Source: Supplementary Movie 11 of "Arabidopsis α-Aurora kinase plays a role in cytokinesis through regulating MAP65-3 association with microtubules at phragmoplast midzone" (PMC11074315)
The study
The authors ask whether α-Aurora, a protein kinase, has a role in cytokinesis in Arabidopsis thaliana. Plant cells divide by building a new cell plate inside the cell, using a microtubule structure called the phragmoplast. They compare control plants with the aur1 aur2 double mutant, in which α-Aurora function is reduced, and follow MAP65-3, a protein that cross-links phragmoplast microtubules.

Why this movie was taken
It is part of the work on MAP65-3 and the cell plate in the mutant. It shows living root cells of an aur1 aur2 seedling (5 days old according to the methods) by confocal microscopy. Three panels, left to right: MAP65-3-GFP alone (grey), FM4-64 alone (grey), and the merge, with MAP65-3-GFP in green and FM4-64 in red. FM4-64 is a membrane dye that outlines cells and labels cell plates. The printed clock runs from 00:00 to 10:00 (read as min:s), 21 frames, about one every 30 s. No scale bar is visible in the frames supplied.

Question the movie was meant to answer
In a dividing aur1 aur2 root cell, where is MAP65-3-GFP relative to the FM4-64-labelled membranes, and does either change over time?

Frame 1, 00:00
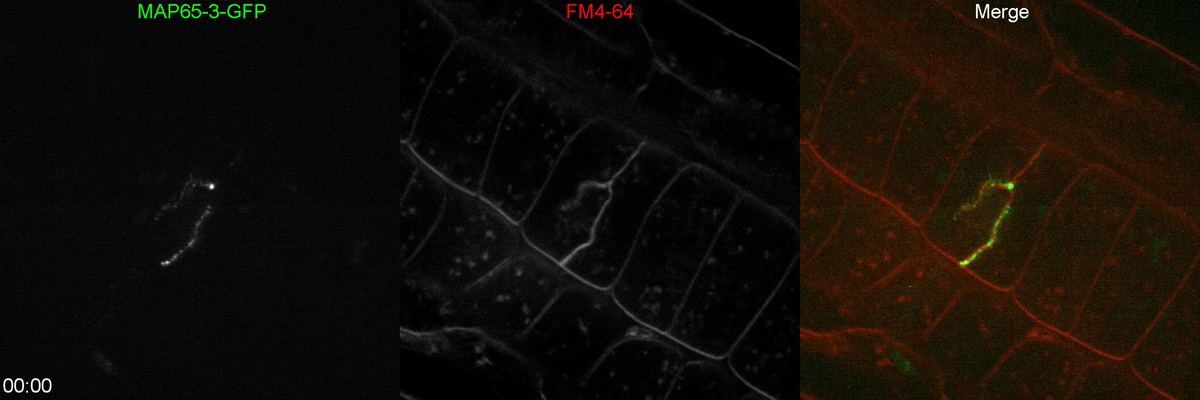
The dividing root cell is late in cytokinesis, and its new partition is misshapen: the FM4-64-labelled plate reaches both side walls but is kinked, and a membrane branch leaves the kink and hooks back into one side of the cell. Around it lie files of non-dividing cells, whose FM4-64-stained puncta are probably endosomes carrying internalised dye.

In plant cytokinesis generally, two opposed microtubule arrays form the phragmoplast and guide vesicles to its midzone, where they fuse into the plate. MAP65-3 cross-links the antiparallel microtubule overlaps there. As the plate expands, microtubules are normally lost behind the advancing edge and assembled at it, so MAP65-3 shifts outward and is lost once the plate attaches. Aurora kinases phosphorylate MAP65 proteins in other work, so reduced α-Aurora might disturb this turnover or the plate's orientation.

Here MAP65-3-GFP is not confined to an outer edge. It sits in uneven patches along much of the main plate, right up to one side wall, lines the branch, and is brightest at the fork. The segment from the fork to the opposite wall has membrane but little MAP65-3, so that part may have finished earlier. The branch could be a second growing plate or a folded sheet cut by this optical section; the coming frames test whether it extends and whether MAP65-3 leaves.

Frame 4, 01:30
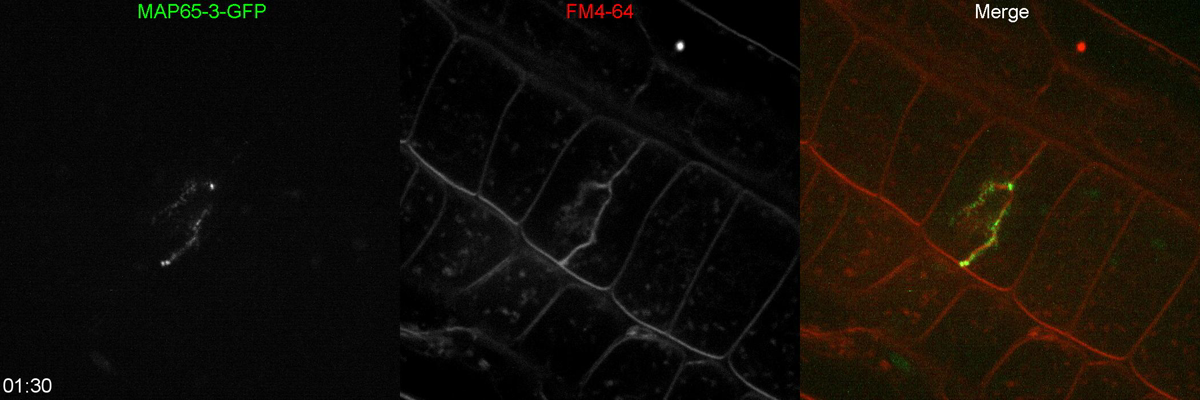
The mutant cell holds its MAP65-3 over these 90 s, while more of its misplaced membrane comes into view. Along the main plate MAP65-3-GFP does not fall: it stays level near the bend and rises slightly between fork and bend and at the side wall, where two puncta mark the contact at both times. Only the fork dims, by about a fifth. So there is no sign yet that MAP65-3 is being cleared behind membrane already laid down. MAP65-3 alone does not show whether the microtubule overlaps it normally binds are still there.

The branch changed more. Its MAP65-3 is more granular, and faint, mottled FM4-64 and MAP65-3 signal now occupies more of the space between it and the main plate, although the branch has not clearly lengthened. This favours a curved sheet seen partly face-on, perhaps still receiving vesicles, over two independent plates, although a small focus shift could also bring such a sheet into view.

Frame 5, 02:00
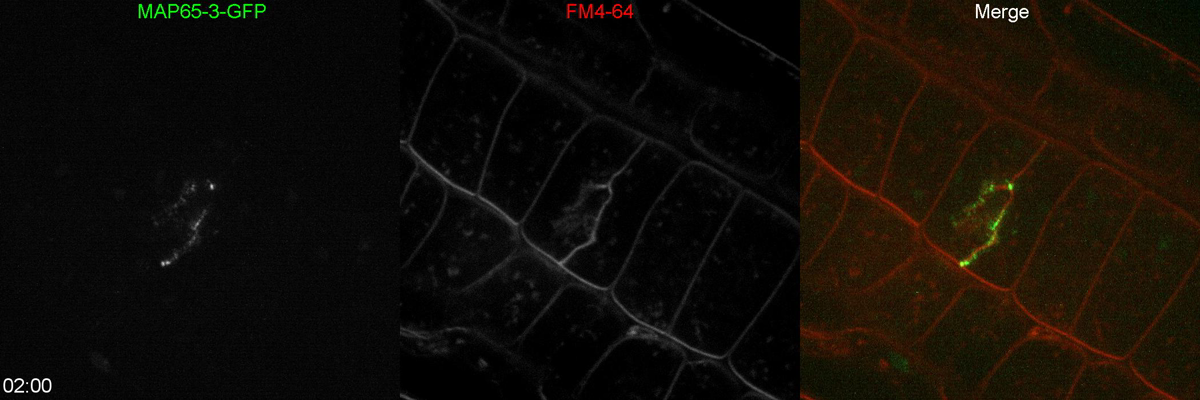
The mutant cell kept the same misshapen plate over these 30 s: the kink, the fork and both wall contacts stayed in place, so any remodelling is local. MAP65-3-GFP still marks the fork and the attachment at the side wall, where the paired puncta persist although the membrane there already appears joined to the wall. This may mean that microtubule overlaps remain, but in a companion movie of another aur1 aur2 cell MAP65-3 stays on the middle of the plate after most microtubules have withdrawn to its edges, so MAP65-3 could also outlast them here. Small shifts among the patches along the main plate, including a clump near its bend, are too slight to call directed movement.

The branch changed more. Its FM4-64 outline has softened into a mottled, feathery area, while granular MAP65-3 still follows its outer side. The short membrane bridge to the fork is largely free of MAP65-3. This fits a tilted, perhaps still immature sheet with MAP65-3 concentrated near its margin, but a slight focus change could produce the same softening. Neither extension nor clearance of MAP65-3 is established yet.

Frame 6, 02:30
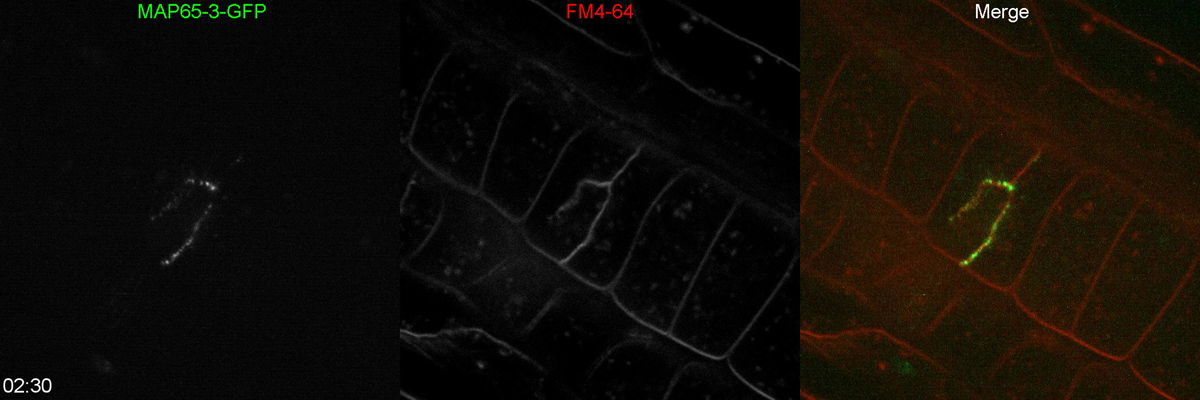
The optical section has shifted in depth, since the neighbouring cells' walls and puncta also changed, so most of this difference reveals the mutant plate's three-dimensional shape rather than 30 s of growth. The feathery membrane between branch and main plate is gone, and the branch is now a crisp FM4-64 line that leaves the fork, bends sharply and ends free in the cytoplasm. This supports a curved sheet that was cut obliquely before and is now cut more nearly edge-on. The main plate's straighter course probably has the same cause.

MAP65-3-GFP follows the membrane at this depth too, in puncta along the main plate and out to the branch's free end, so it is spread over much of the sheet rather than restricted to one rim. The bridge, largely free of MAP65-3 at 02:00, now carries bright puncta beside the fork, and the very faint signal on the segment toward the opposite wall sharpens into a punctum. Bare stretches in one section therefore cannot be taken as completed clearance, although new recruitment is also possible.

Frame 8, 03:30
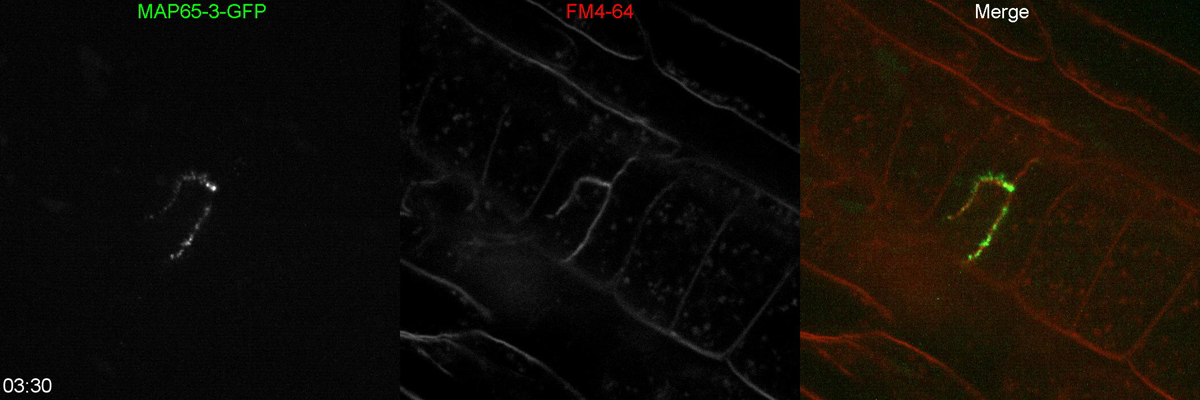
The mutant cell's extra membrane is a sheet with real depth, and it keeps its MAP65-3. Over the first 30 s the plate hardly changed. The focal plane then moved markedly, blurring the side wall and changing the neighbouring cells' outlines, yet the fork and hooked branch persist, so the branch is not a thin tubule. Its FM4-64 outline is now a smooth curve, and its free end lies almost where it was, giving no sign of growth toward a wall.

MAP65-3-GFP still follows both arms in puncta and is brightest at the fork. On the bridge it forms a short, spiky fringe on the branch's outer face, possibly cross-linked microtubule bundles running out from the membrane. The segment beyond the fork remains nearly free of MAP65-3, at this depth too, which strengthens the idea that it finished earlier. The last puncta on the main plate now stop just short of the blurred wall, but with the new depth this cannot be read as detachment or clearance.

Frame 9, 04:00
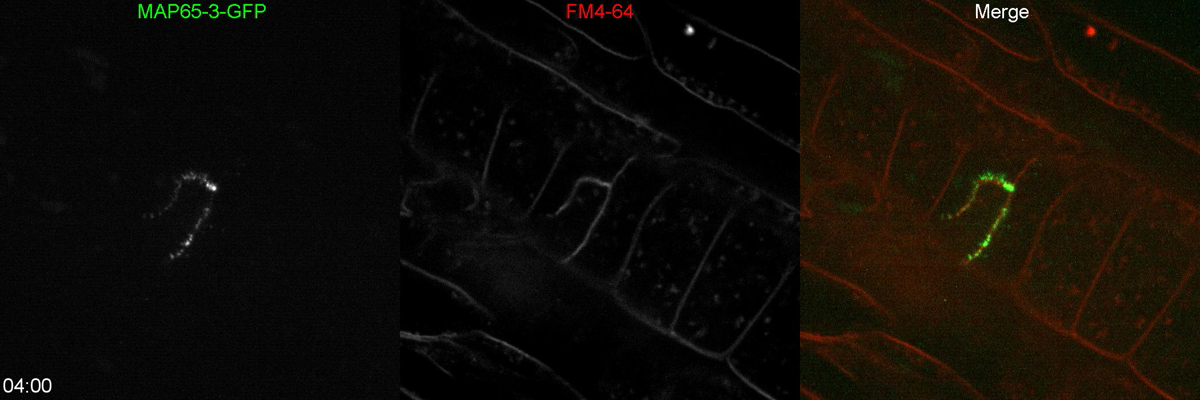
The mutant cell holds both its misplaced membrane and its MAP65-3 in place over these 30 s. The neighbouring cells stay nearly as they were, so the section has hardly moved, and the unchanged fork, hooked branch and main plate mean that little was built or dismantled at this depth.

The spiky MAP65-3-GFP fringe persists on the outer face of the bridge, so it is not a one-frame flicker. MAP65-3 normally concentrates at the phragmoplast midzone, so a one-sided fringe may mean that it decorates short microtubule bundles leaving the membrane, though a tilted sheet could also look lopsided. The fork stays brightest, and the membrane just below it on the main plate remains nearly bare, so retention is patchy.

At the branch's free end, two MAP65-3 puncta cap the fading last stretch of FM4-64-labelled membrane, the outer one at or just beyond its limit. Both were already there at 03:30, so they show MAP65-3 held at an unattached margin, perhaps ahead of membrane still to be assembled, rather than a new advance.

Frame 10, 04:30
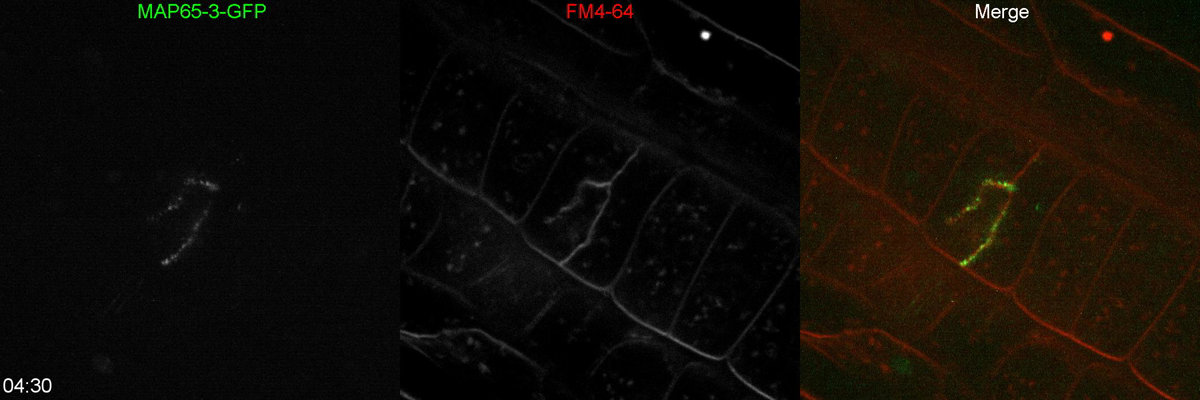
The mutant plate still carries MAP65-3 where it meets the side wall. The section has moved back to a depth where that wall is sharp, and MAP65-3-GFP runs along the main plate to a bright cluster at the contact. The gap noted at 03:30 therefore reflected depth, not detachment or clearance. In normal cytokinesis MAP65-3 declines and finally disappears at this late stage (PMC10355833), so its presence at a contact that looks complete could mean delayed removal, with or without surviving microtubule overlaps.

The fringe on the bridge has largely gone, leaving puncta close to the membrane, and the fork is less than half as bright, near its level before the section moved at 03:30. These differences need not mean disassembly: the fringe may be confined to one depth, as expected if a tilted sheet or locally splayed bundles produced it.

The branch again bends sharply and carries patchy MAP65-3 to its free end, which remains short of any wall. The segment beyond the fork is still almost bare, so MAP65-3 retention differs between parts of the same plate.

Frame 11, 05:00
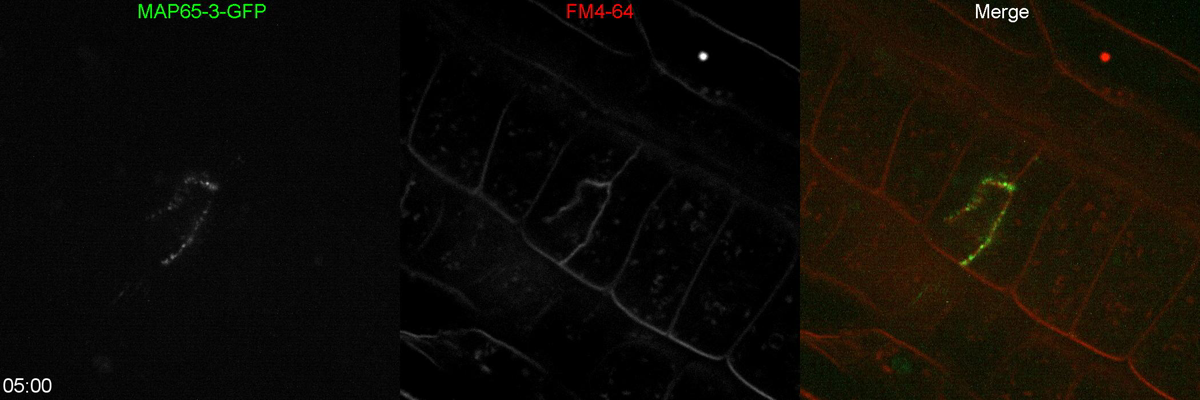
The mutant cell's plate has stalled, or is changing too slowly to see in 30 s: the fork, wall contact and free branch tip hold their places, and MAP65-3-GFP stays on both arms. Along the main plate it again resolves into separate puncta, strongest toward the side wall, with no sign of a sweep toward the plate margin. The signal at the wall contact is slightly weaker, too small a step to call clearance.

A faint MAP65-3 fringe is back on the bridge's outer face near the fork, supporting a depth-dependent structure rather than overlaps dismantled at 04:30. The segment beyond the fork carries a faint punctum near the opposite wall in both frames, so it is not wholly cleared.

In the adjacent cell file, short, parallel, faint MAP65-3 filaments are clearer than before. The hazy FM4-64 there suggests the section grazes that cell's surface, so they are probably cortical microtubule bundles, unrelated to this division.

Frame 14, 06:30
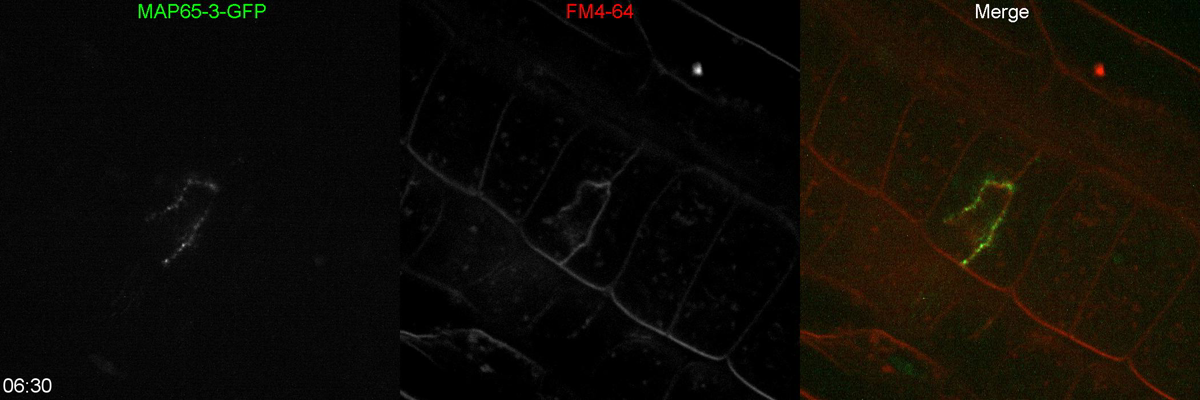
The mutant cell has begun to shift MAP65-3 between parts of its plate while the plate's layout holds. MAP65-3-GFP falls by about a third at the fork, steadily over these 90 s, and by about a fifth at the side-wall contact, mostly in the last 30 s. It rises by about a quarter on the lower main plate, where a punctum at the bend is now brighter than the wall contact, and also somewhat on the branch. The plate's total signal is unchanged, so bleaching does not explain the pattern. MAP65-3 may be leaving some sites and binding others, or this section may be creeping through a tilted sheet.

Mottled FM4-64 signal has grown in the angle between branch and main plate, about doubling relative to the plate membrane beside the bend. At 02:00 the haze lay nearer the branch. It could be another part of the curved sheet cut obliquely, or membrane gathering at the bend.

The branch tip still ends free, without clear extension. Beyond the fork the membrane stays nearly bare, but its punctum near the opposite wall persists, perhaps a small remnant of the phragmoplast there.

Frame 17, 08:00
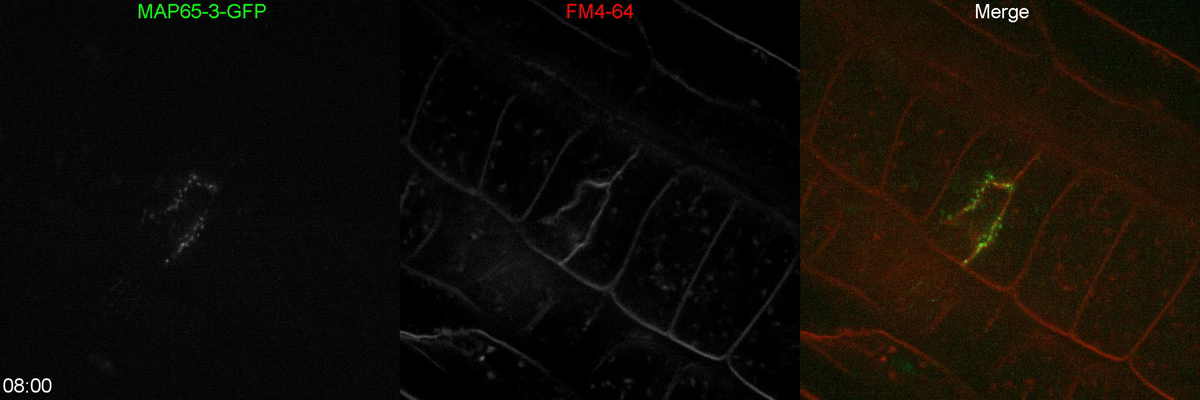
The mutant cell is losing MAP65-3 from its attachment to the side wall while keeping it elsewhere. MAP65-3-GFP at the contact falls by nearly half in 90 s, step by step. The FM4-64-labelled contact stays as clear, and MAP65-3 on the lower main plate and branch does not fall. Neither bleaching nor a lost contact explains this, so it is probably local release at a finished attachment, as expected late in cytokinesis, although slow movement through a tilted sheet could contribute.

Along both arms MAP65-3 also resolves into beads. By 08:00 beads flank the lower main plate on both sides, while those on the branch stand off its outer face, as the fringe on the bridge did at 03:30. The main plate shows no such one-sided offset, so drift between channels is not the cause. The beads may be clusters on small microtubule bundles beside the membrane, or points where a tilted sheet meets this section.

The FM4-64 haze persists beside the lower bend. The branch tip gains scattered MAP65-3 puncta without clear membrane extension, and the punctum near the opposite wall is barely detectable.

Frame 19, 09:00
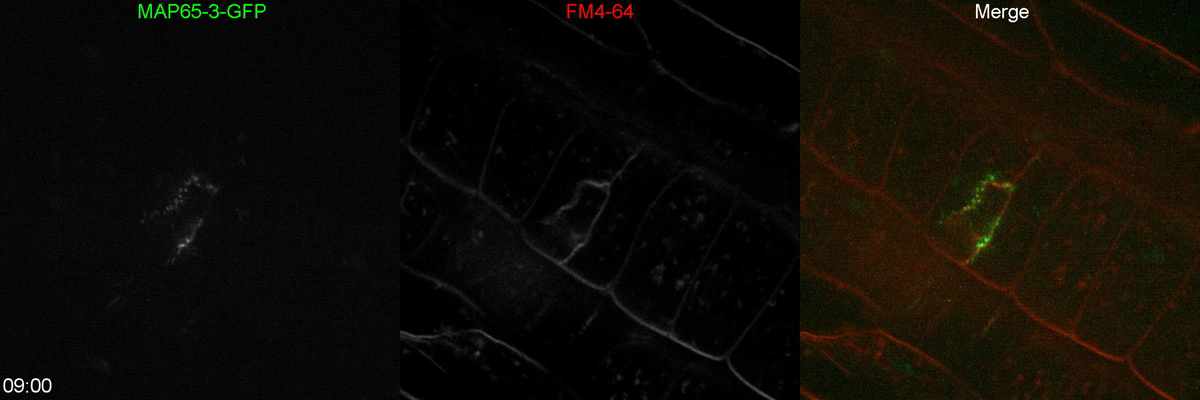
The mutant cell concentrates MAP65-3 on its lower main plate as the wall contact goes on losing it. Beads flanking this arm give way within 30 s to a more compact patch on the FM4-64 line, which by 09:00 is the brightest MAP65-3-GFP site. At the contact the punctum is gone by 08:30 and only weak signal remains at 09:00, while the membrane there stays distinct. The decline has now run without reversal since 05:00, unlike the gap at 03:30 when the wall itself blurred, so late clearance after attachment is the likelier reading. MAP65-3 released there may rebind at the patch, but the frames do not trace molecules.

The membrane is not entirely static either. The FM4-64 haze has condensed into a spot immediately beside the MAP65-3 patch, in the angle facing the branch. Vesicles or folded membrane may be collecting where MAP65-3 is retained, or the section may cut a fold of the plate there.

On the branch, the beads stay on the outer face in all three frames, so that offset is stable. They may mark microtubule bundles on one side of the sheet, or a tilted rim. The tip still ends free.

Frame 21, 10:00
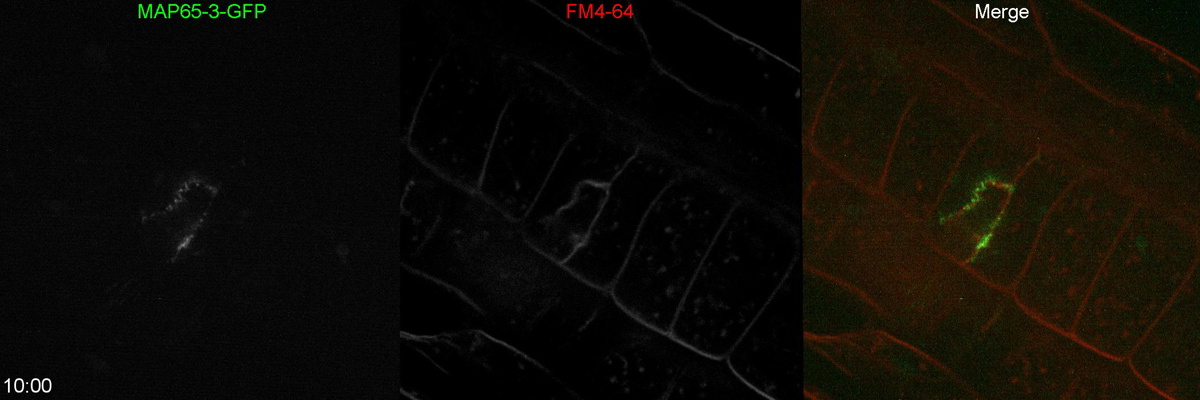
The mutant cell reaches the end of the recording with its misplaced plate unresolved and its MAP65-3 redistributed. The compact MAP65-3-GFP patch on the lower main plate persists through this minute, still beside its spot of FM4-64, so their gathering was not a one-frame effect. At the side wall only a weak trace is left: since 04:30 the contact has lost about three-quarters of its MAP65-3, while the lower plate and the branch each gained about half and the plate's total stayed level. This looks like late clearance at one attachment with retention elsewhere, although slow drift in depth could add to it.

The branch keeps its beads on the outer face, now linked into a more continuous zigzag. A small MAP65-3 cluster caps its free end at the outer limit of the membrane, which does not advance in this minute.

A MAP65-3-bearing branch on an already attached plate resembles sac9-3 cells, where persistent MAP65-3 accompanies branching (PMC10355833). That fits impaired MAP65-3 removal with reduced α-Aurora, but one cell without a control here cannot establish it. Without a microtubule label, retained MAP65-3 does not prove surviving overlaps.

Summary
A plant cell builds its partition from vesicles guided by phragmoplast microtubules. MAP65-3 cross-links the microtubule overlaps and normally moves outward with the growing plate edge, then disappears. At 00:00 this aur1 aur2 cell already has a kinked plate spanning it, plus a membrane branch ending free in the cytoplasm. MAP65-3-GFP lines the branch and the main plate up to one side wall and is brightest at the fork. The segment beyond the fork is nearly bare, so it probably finished earlier.

For the first 90 s MAP65-3 holds on the main plate. Focus changes at 02:30–04:30 indicate that the branch is a sheet with depth. From about 05:00 MAP65-3 redistributes: it drains from the wall contact and the fork, and builds up on the branch and lower main plate, where it forms a compact patch by 09:00. FM4-64 signal condenses beside that patch. By 10:00 the wall contact has lost about three-quarters of its 04:30 signal, while the plate's total is level. The membrane's overall layout persists.

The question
MAP65-3-GFP lies along much of the misshapen FM4-64-labelled plate, on both the main plate and the branch, but hardly on the segment beyond the fork (00:00, 02:30, 04:30). It does change: it leaves the wall contact and fork and gathers on the lower plate and the branch's outer face (05:00–10:00). The membrane keeps its fork, wall contacts and free end, apart from the FM4-64 spot growing at the lower bend (06:30–10:00). At the branch tip, MAP65-3 ends slightly farther out late in the movie than at 04:30, by roughly a tenth of the main plate's length, but a similar outer punctum at 04:00 shows that depth could explain this. The movie answers the location clearly and the change fairly well, limited by focus drift. In companion movies, a control cell clears MAP65-3 from the plate's middle together with microtubules, whereas an aur1 aur2 cell keeps it there after most microtubules have gone. Retention here therefore fits delayed MAP65-3 removal and need not mean lasting overlaps. One mutant cell cannot show that reduced α-Aurora causes this.

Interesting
1. MAP65-3 sits on the branch's outer face from 03:30, becoming a zigzag by 10:00. It could mark one-sided microtubule bundles or a tilted rim. The offset is fairly sure, its cause uncertain. Fast z-stacks with a microtubule marker would separate these.

2. MAP65-3 drains from the wall contact while a MAP65-3 patch and an FM4-64 spot form together on the lower plate. MAP65-3 may be released and rebind where membrane collects. In sac9-3 mutants, persistent MAP65-3 inside the plate edge goes with a branch emerging there (PMC10355833), so the spot might be the start of another. Confidence is moderate for the local loss and low for the link. Photoconvertible MAP65-3 would test movement, and longer volume imaging would show whether the spot grows.

3. Faint MAP65-3 filaments appear in a neighbouring, apparently non-dividing cell, clear in most frames from 04:30 on. They are probably cortical bundles, perhaps reflecting reporter expression level or MAP65-3 binding outside cytokinesis. I am moderately sure they are filaments but not that they depend on the mutation. Imaging with a microtubule marker in control and mutant roots, at matched reporter levels, would tell.

